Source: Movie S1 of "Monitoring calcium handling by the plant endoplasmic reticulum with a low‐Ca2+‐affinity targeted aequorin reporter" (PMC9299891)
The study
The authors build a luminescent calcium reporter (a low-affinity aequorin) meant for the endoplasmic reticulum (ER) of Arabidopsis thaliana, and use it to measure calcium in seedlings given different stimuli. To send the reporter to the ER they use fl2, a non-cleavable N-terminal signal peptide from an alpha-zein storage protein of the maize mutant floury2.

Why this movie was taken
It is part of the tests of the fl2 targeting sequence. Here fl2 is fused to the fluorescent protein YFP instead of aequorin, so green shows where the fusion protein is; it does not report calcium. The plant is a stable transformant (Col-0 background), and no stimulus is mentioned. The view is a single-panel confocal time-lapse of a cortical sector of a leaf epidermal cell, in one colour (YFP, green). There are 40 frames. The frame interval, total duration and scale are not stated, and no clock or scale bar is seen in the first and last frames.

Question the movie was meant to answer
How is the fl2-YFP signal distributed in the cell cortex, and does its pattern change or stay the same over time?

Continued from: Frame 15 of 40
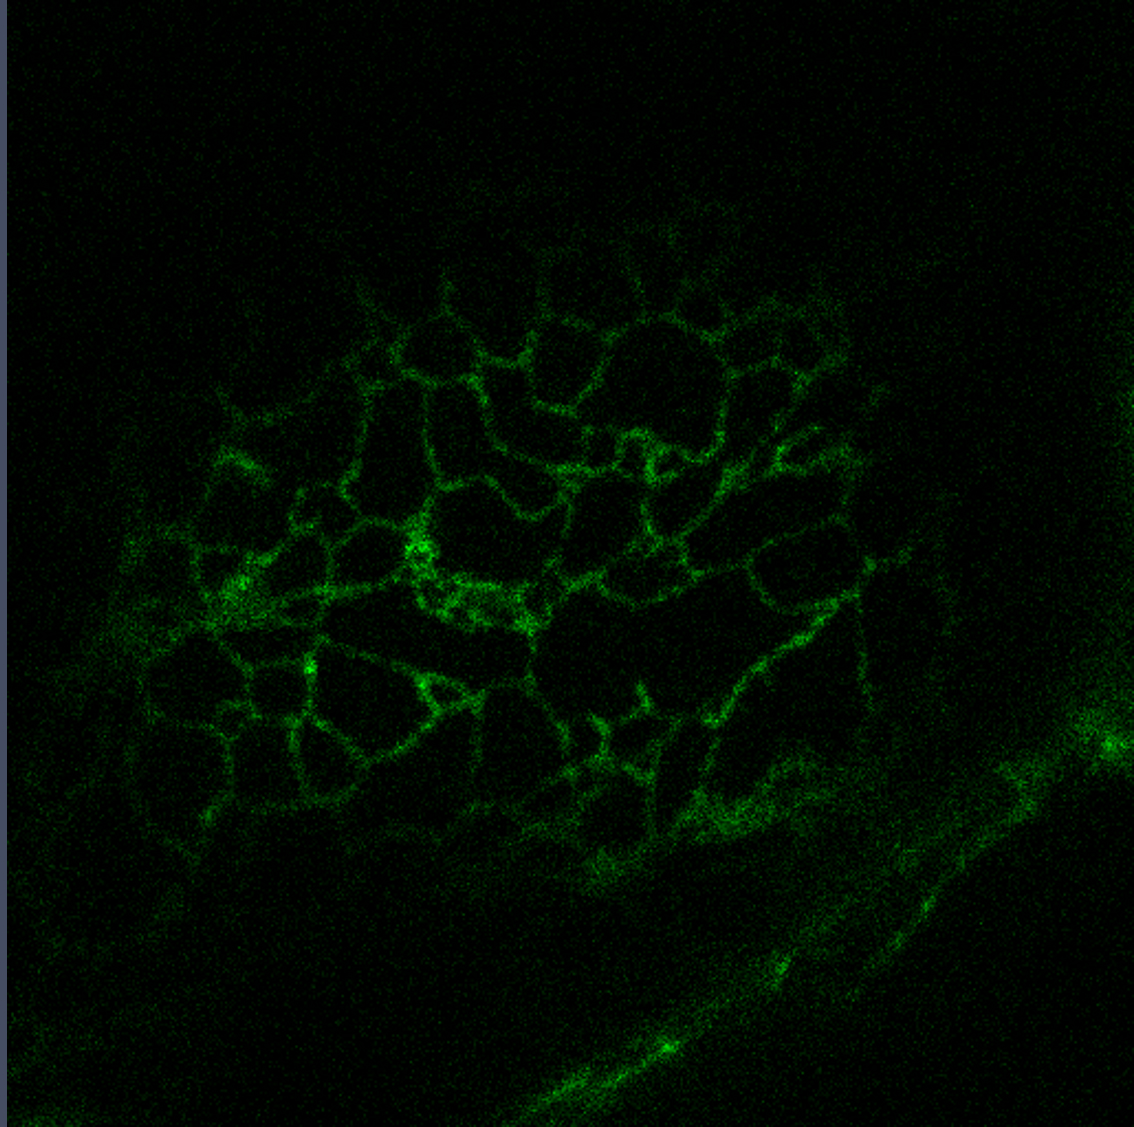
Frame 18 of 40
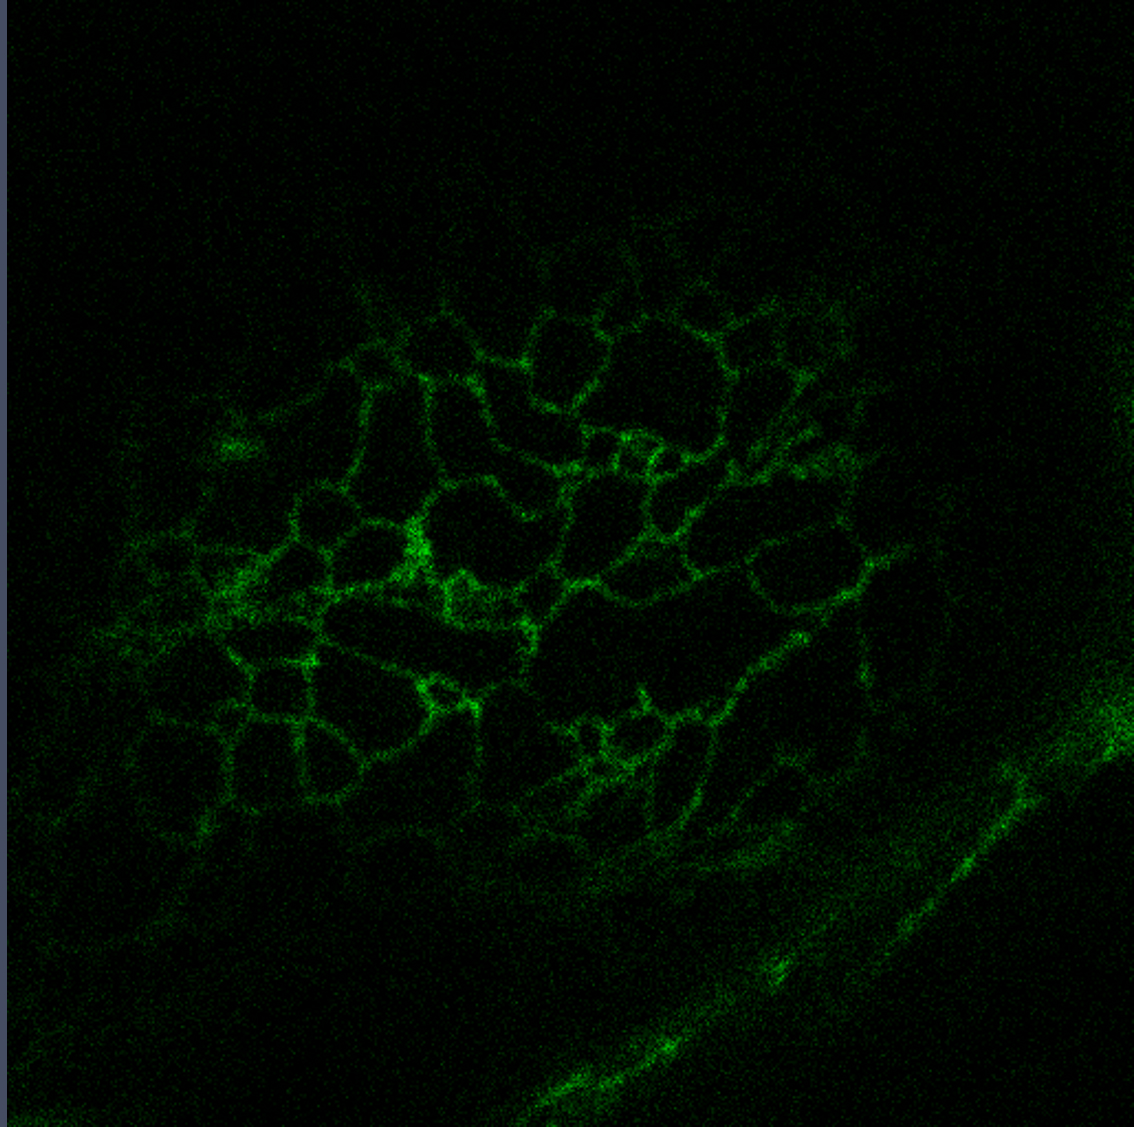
The ER now makes and loses connections within the same small cluster toward the labelled edge. The bare stub left by the sliding junction first joins the neighbouring strand and encloses a tiny ring. The strand running from this cluster to the central patch then abruptly parts, leaving a free end beside the ring and opening two polygons into one. Pulling may have torn the strand or its junction, although slipping out of focus is possible. The link to the long tubule, almost a gap earlier, is continuous again, so it probably never separated fully. The nearby free-ended tubule barely moves, which keeps tethering plausible.

The tubule beside the node dims near its joined end, as it did in the opening frames when a faint link was still traceable, so this is probably a thin stretch losing membrane or focus rather than a detachment.

The central meshwork shortens into a compact patch, while a small sheet at the base of the oblique tubules resolves into a clean three-way junction. The diffuse stream disperses into thin strands. fl2-YFP remains in the network.

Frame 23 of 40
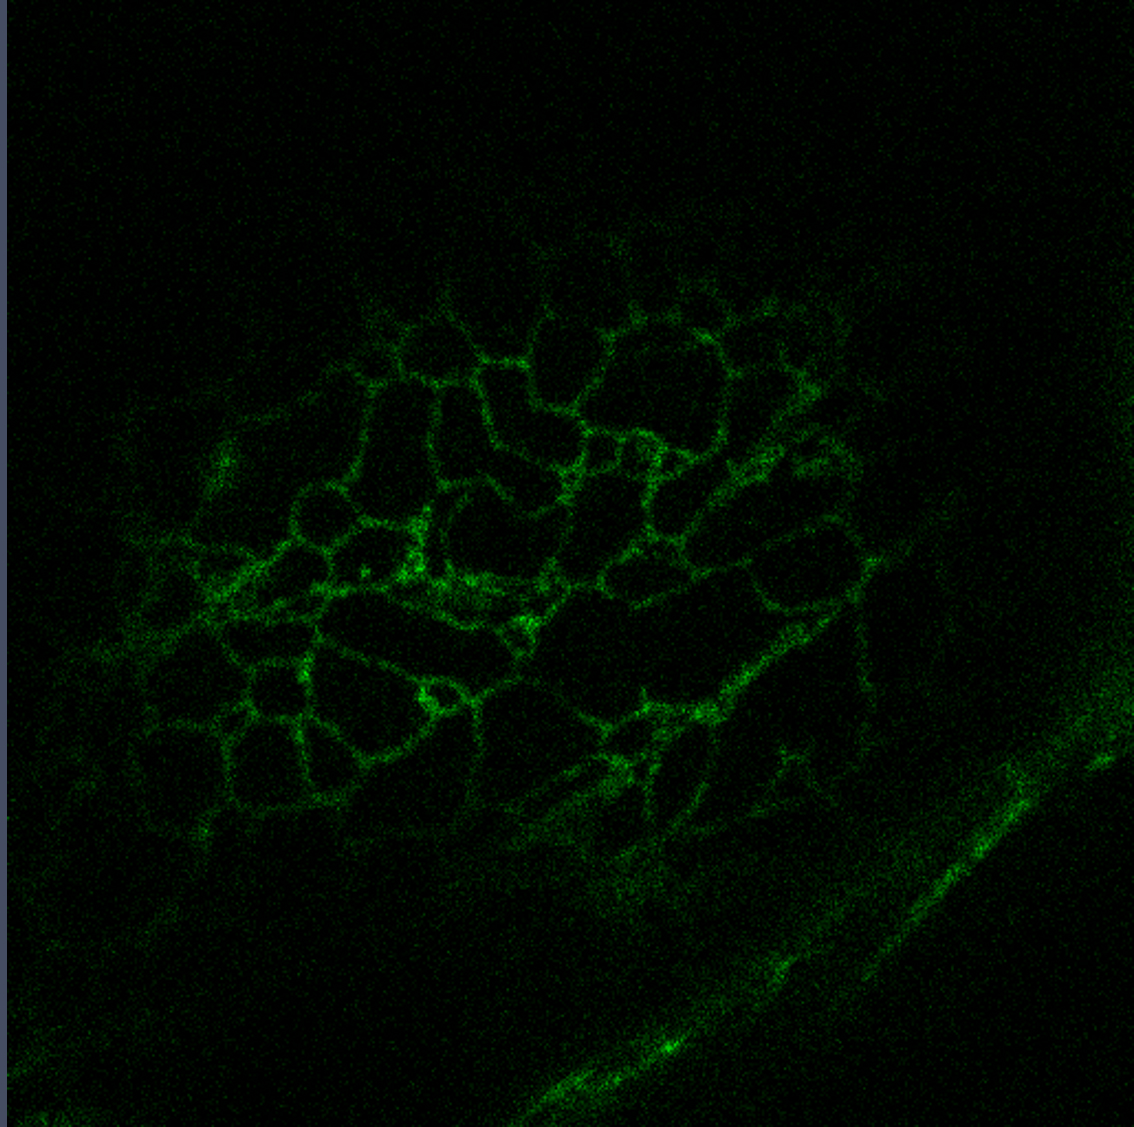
The ER quickly rebuilds the connection it lost toward the labelled edge. The parted strand is faintly traceable again in the next frame and soon runs back to the junction it had used before it slid, dividing the merged space; by now it is a thin arched tubule. Tip extension and fusion would explain this, although so fast a return to the old site also suits a strand that had slipped partly out of focus. Within the same cluster, the tiny ring disappears, a sheet-like patch briefly fills part of the neighbouring polygon, and the long tubule beside it ends up thicker, suggesting that the sheet's membrane drained into it. The short free-ended tubule there stays put, still consistent with tethering.

The ridge at the bright junction across the polygon from the node splits into two separate strands, while the central patch flattens into a strip along the band, probably under axial pulling.

On the band strand beyond that bright junction, a compact fl2-YFP spot gathers, then moves off the strand and now lies alone inside the small polygon there. It could be a tubule tip seen end-on, a small ER-derived body or a Golgi stack; the rest of the label still follows the ER.

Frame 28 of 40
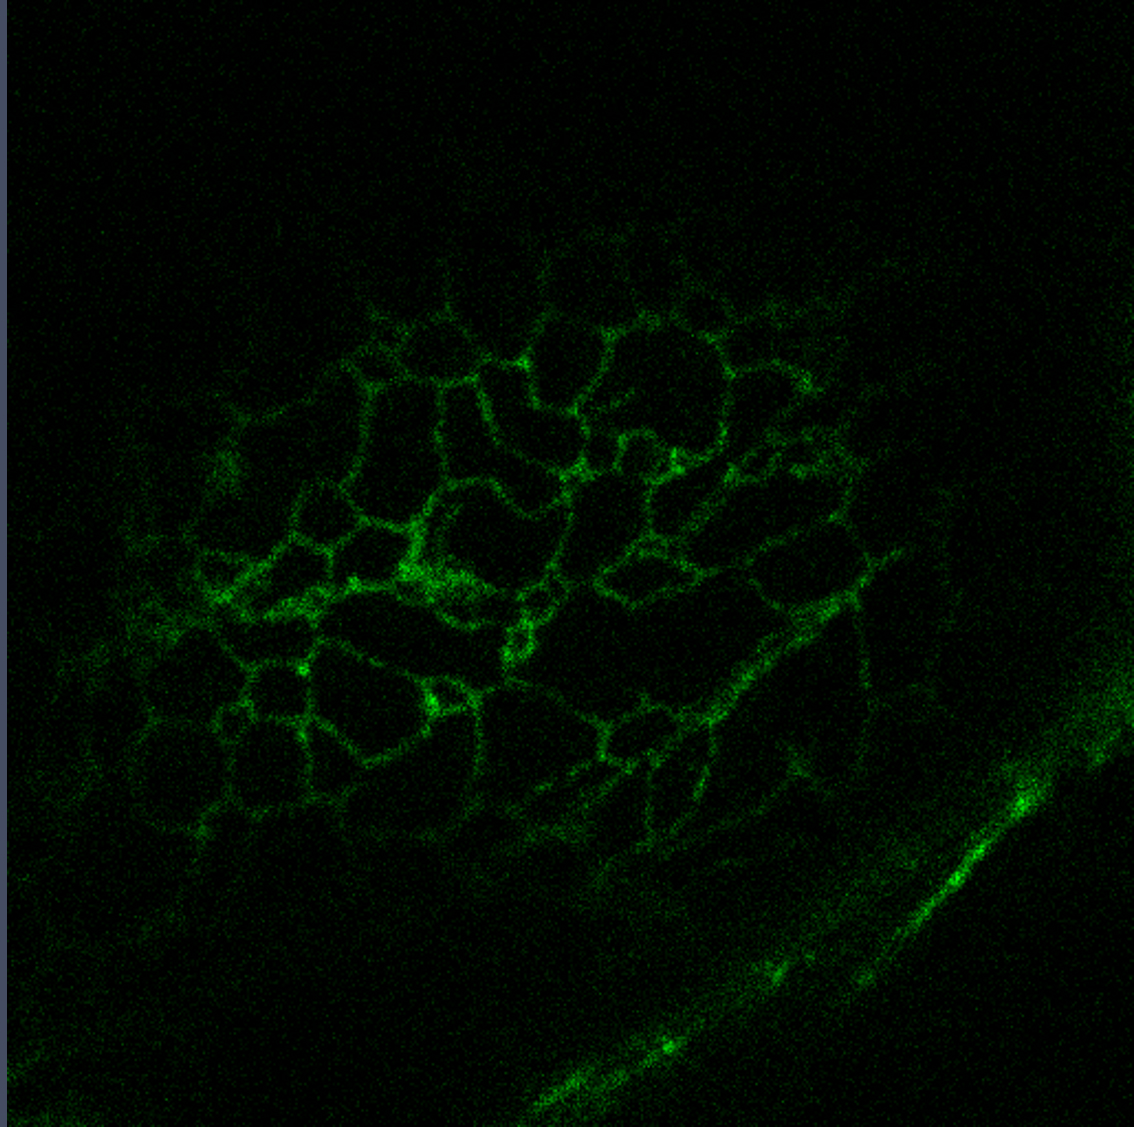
The ER draws the central strip away from the original node and packs it at the bright junction across the polygon. The junction first condenses where its two strands had separated; a sheet-like patch then fills out at its base, while the strip's node end is reduced to tubules and a chain of tiny rings. The membrane reservoir therefore keeps its place on the far side of the node and does not return to where it began, which fits sustained myosin pull along the suggested actin bundle, though membrane tension could contribute.

Toward the labelled edge, the dense patch in the rebuilt cluster resolves into slender tubules. The arched tubule there stays joined, as expected if it has fused. In a large outer polygon, a thin free-ended tubule appears, probably a growing tip not yet captured.

The small fl2-YFP spot stays alone inside its polygon through most of this interval, drifting slowly, then reaches the border again, where a bright point now lies. A spot that stands apart for several frames in a row is not a flicker. Rejoining the strand would suit a tubule tip, a small ER-derived body or a Golgi stack riding on the ER.

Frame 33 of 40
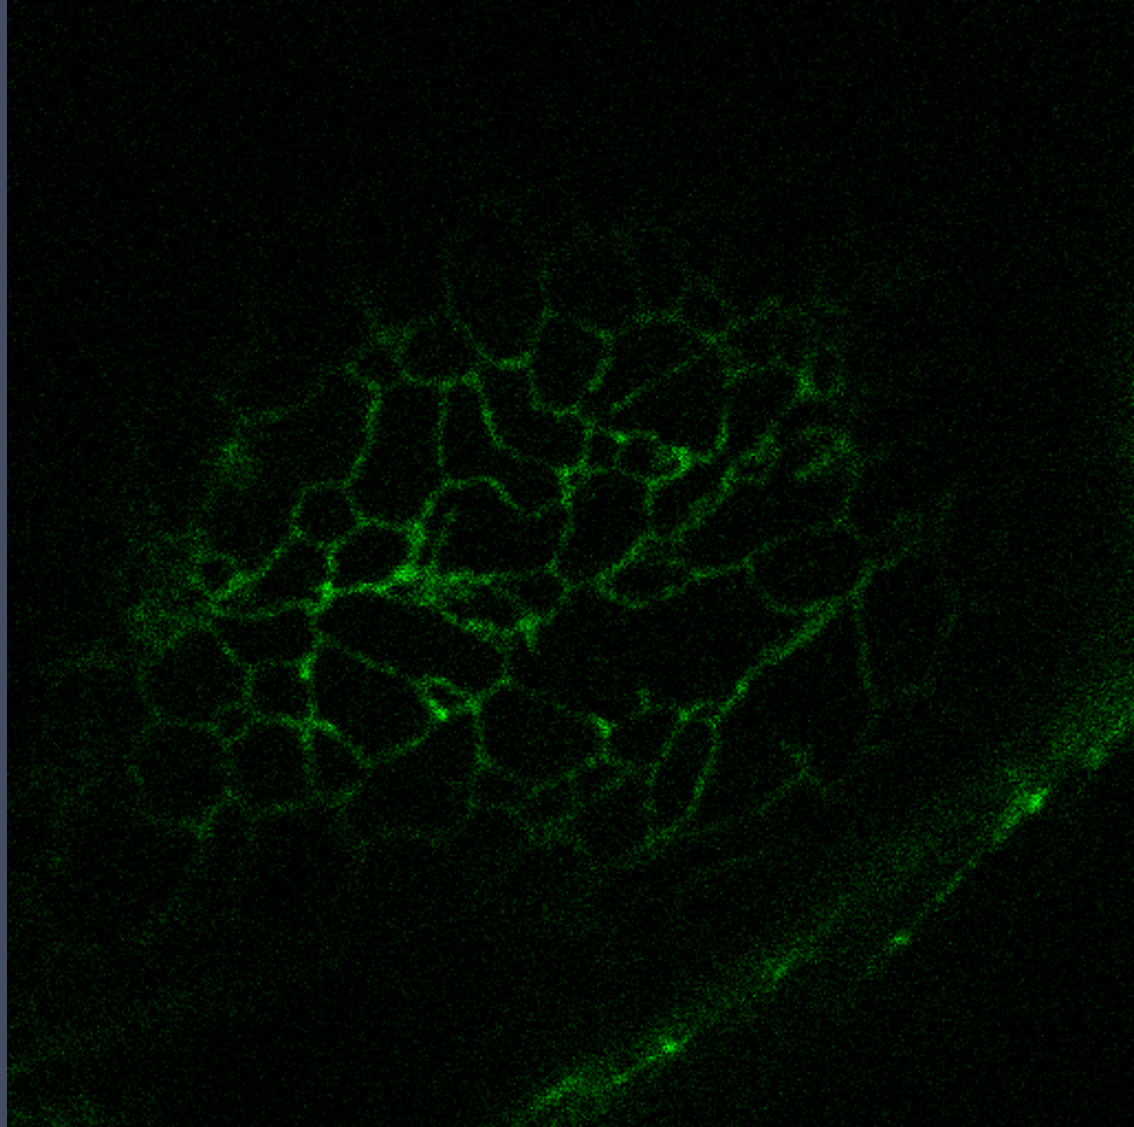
The ER is adding a new cross-connection. In the large outer polygon, the free-ended tubule lengthens almost straight across the space and reaches the opposite border. This supports the earlier reading of a growing tip, probably drawn along actin. Its original base now seems to stop just short of the border it grew from, so the tubule may be letting go there, although a dim stretch could bridge the gap.

Toward the labelled edge, the thick long tubule thins. A dense patch forms at its inner end, then opens through a tiny ring into a clean elongated polygon. Membrane probably flowed toward this junction before returning to tubules. The short free-ended tubule nearby still hardly moves, consistent with tethering.

The diagonal strand now runs straight into the junction below, flattening the loop beside it, as expected if tension rose along its axis. In the central band, the chain of tiny rings at the original node collapses into a compact point. Strands stretch toward it from the sheet at the bright junction, yet most of that sheet stays where it had gathered.

No isolated fl2-YFP spot is clear in the small polygon now, so the spot has probably merged with the strand or left focus.

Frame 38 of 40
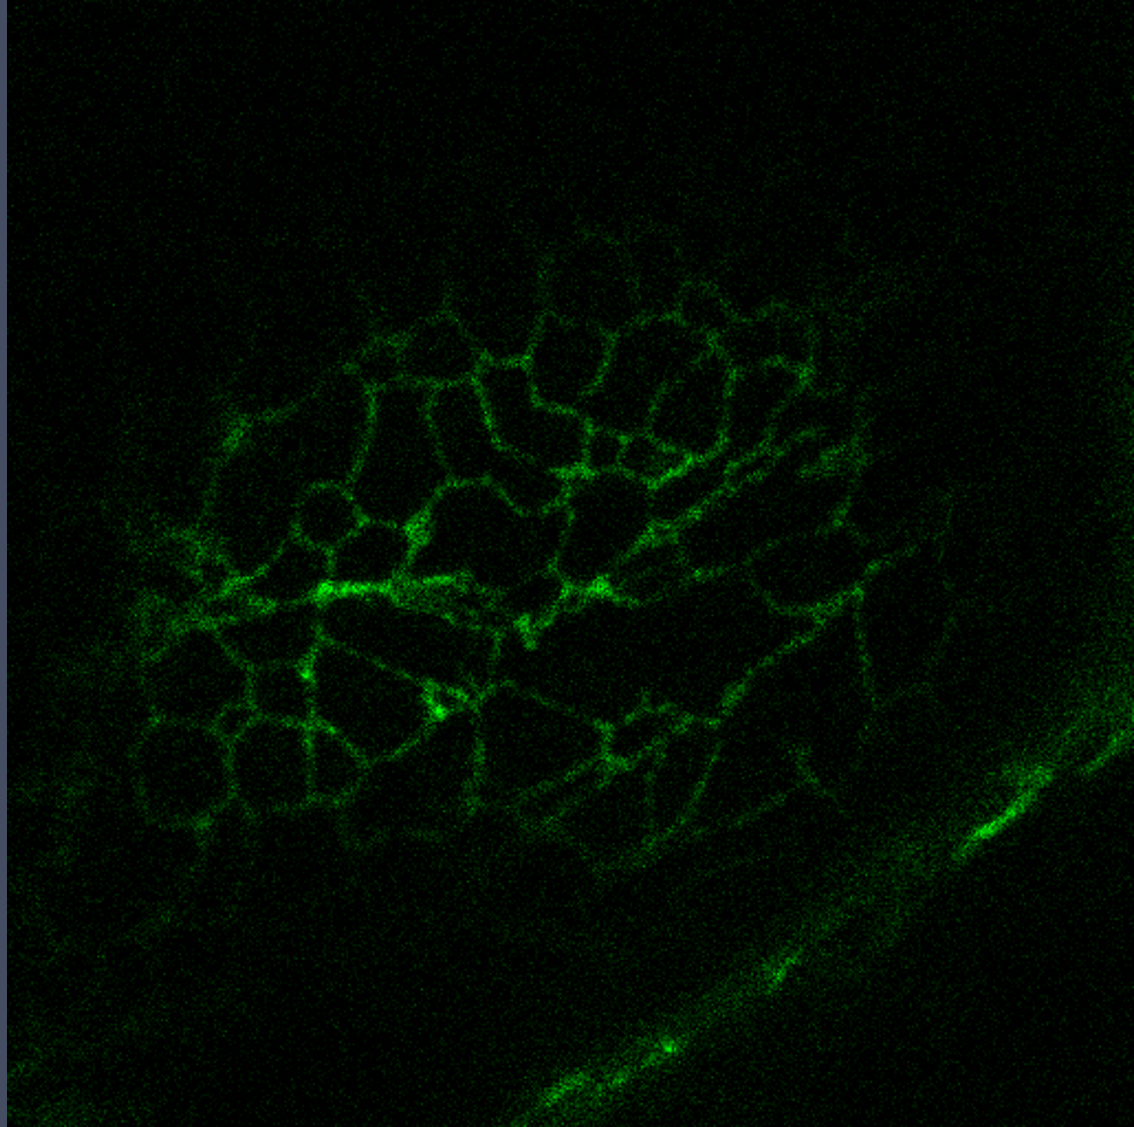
The ER pulls the sheet at the bright junction into a dense ridge along the central band. The sheet first condenses beneath the junction, then its membrane moves along the band, away from the compact point, until a thick, straight bar runs to the outer junction. The short second strand at the bright junction disappears, while the meshwork toward the compact point fades. This fits myosin drawing ER along the suggested actin bundle, although part of the meshwork may have left focus. It also carries the reservoir one step farther from the original node.

In the large outer polygon, the new tubule keeps its contact on the far side while its original base moves. That end meets the lower border, then shifts along it over several frames, so the tubule becomes curved and divides the space. The end probably slides along the border, or detaches and re-fuses repeatedly; the first-made end seems the less stable of the two.

Toward the labelled edge, the elongated polygon becomes less distinct as a small polygon forms beside its upper end. The short free-ended tubule persists, still consistent with tethering. fl2-YFP follows these rearrangements, with no separate bodies evident.

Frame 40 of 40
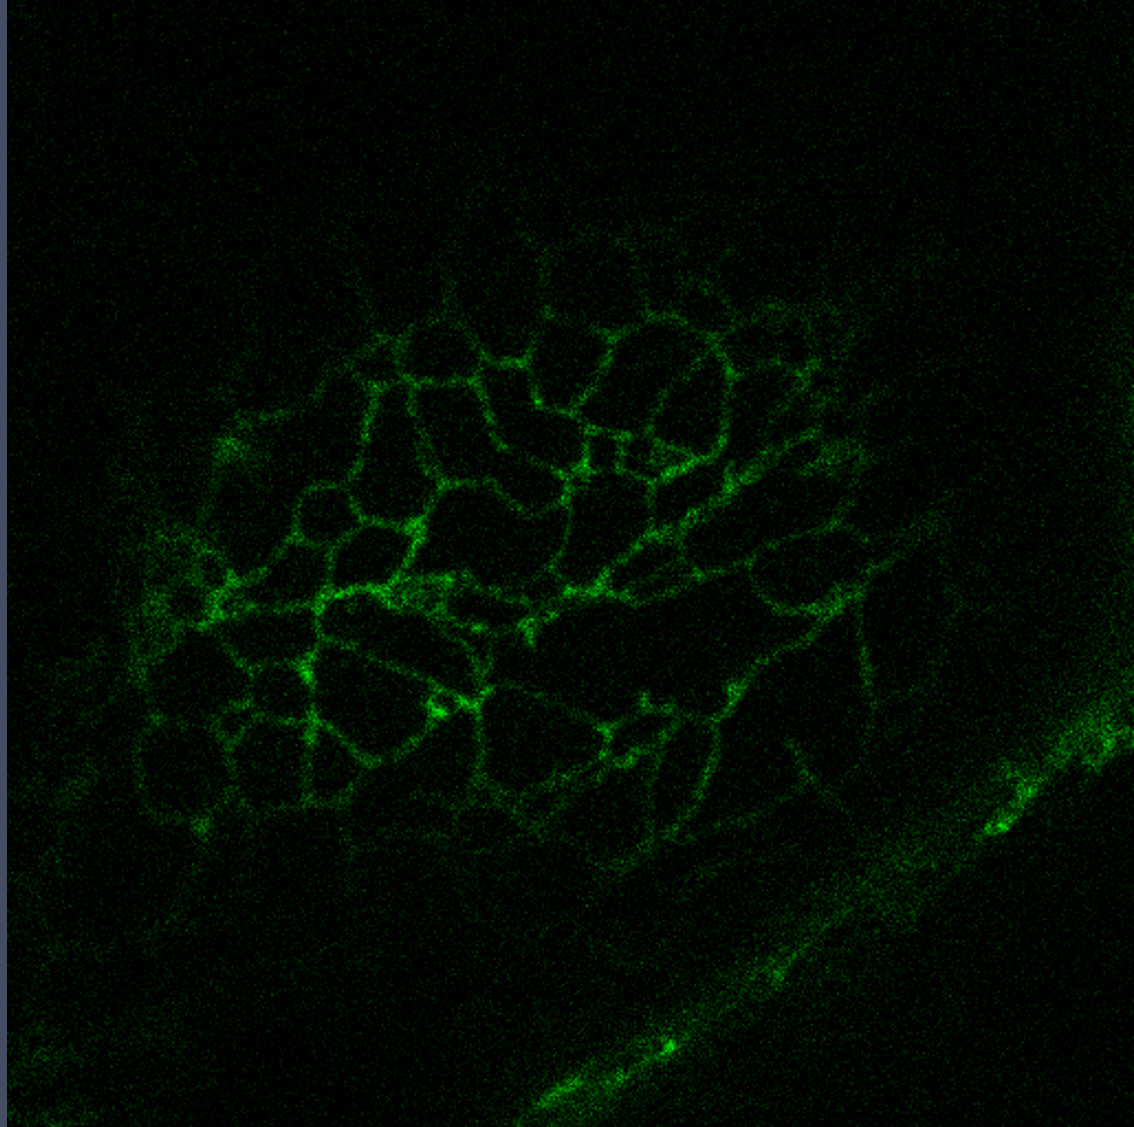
The ER disperses the dense ridge it had just gathered, while its framework stays in place. The bar first thins as the strand beyond the outer junction thickens, so some membrane probably slides outward along the band. A kinked tubule and a smaller sheet-like patch remain, as if axial pull had eased. Between this patch and the compact point, the membrane now encloses a clear polygon, consistent with sheet converting to tubules.

Above the band, one tubule's junction slides stepwise along its supporting strand. Beside it, a thin tubule dims almost to a gap and is then faintly traceable again, so that link is narrow and probably never opened. The tubule that divided the large outer polygon is now continuous from border to border and stays in place, which supports its attachment at both ends. The short free-ended tubule toward the labelled edge also persists.

fl2-YFP ends as it began, in a continuous cortical ER network whose connections and sheets change, with small bright points but no large aggregates. This supports fl2 as an ER-targeting sequence, although the movie has no second ER marker.

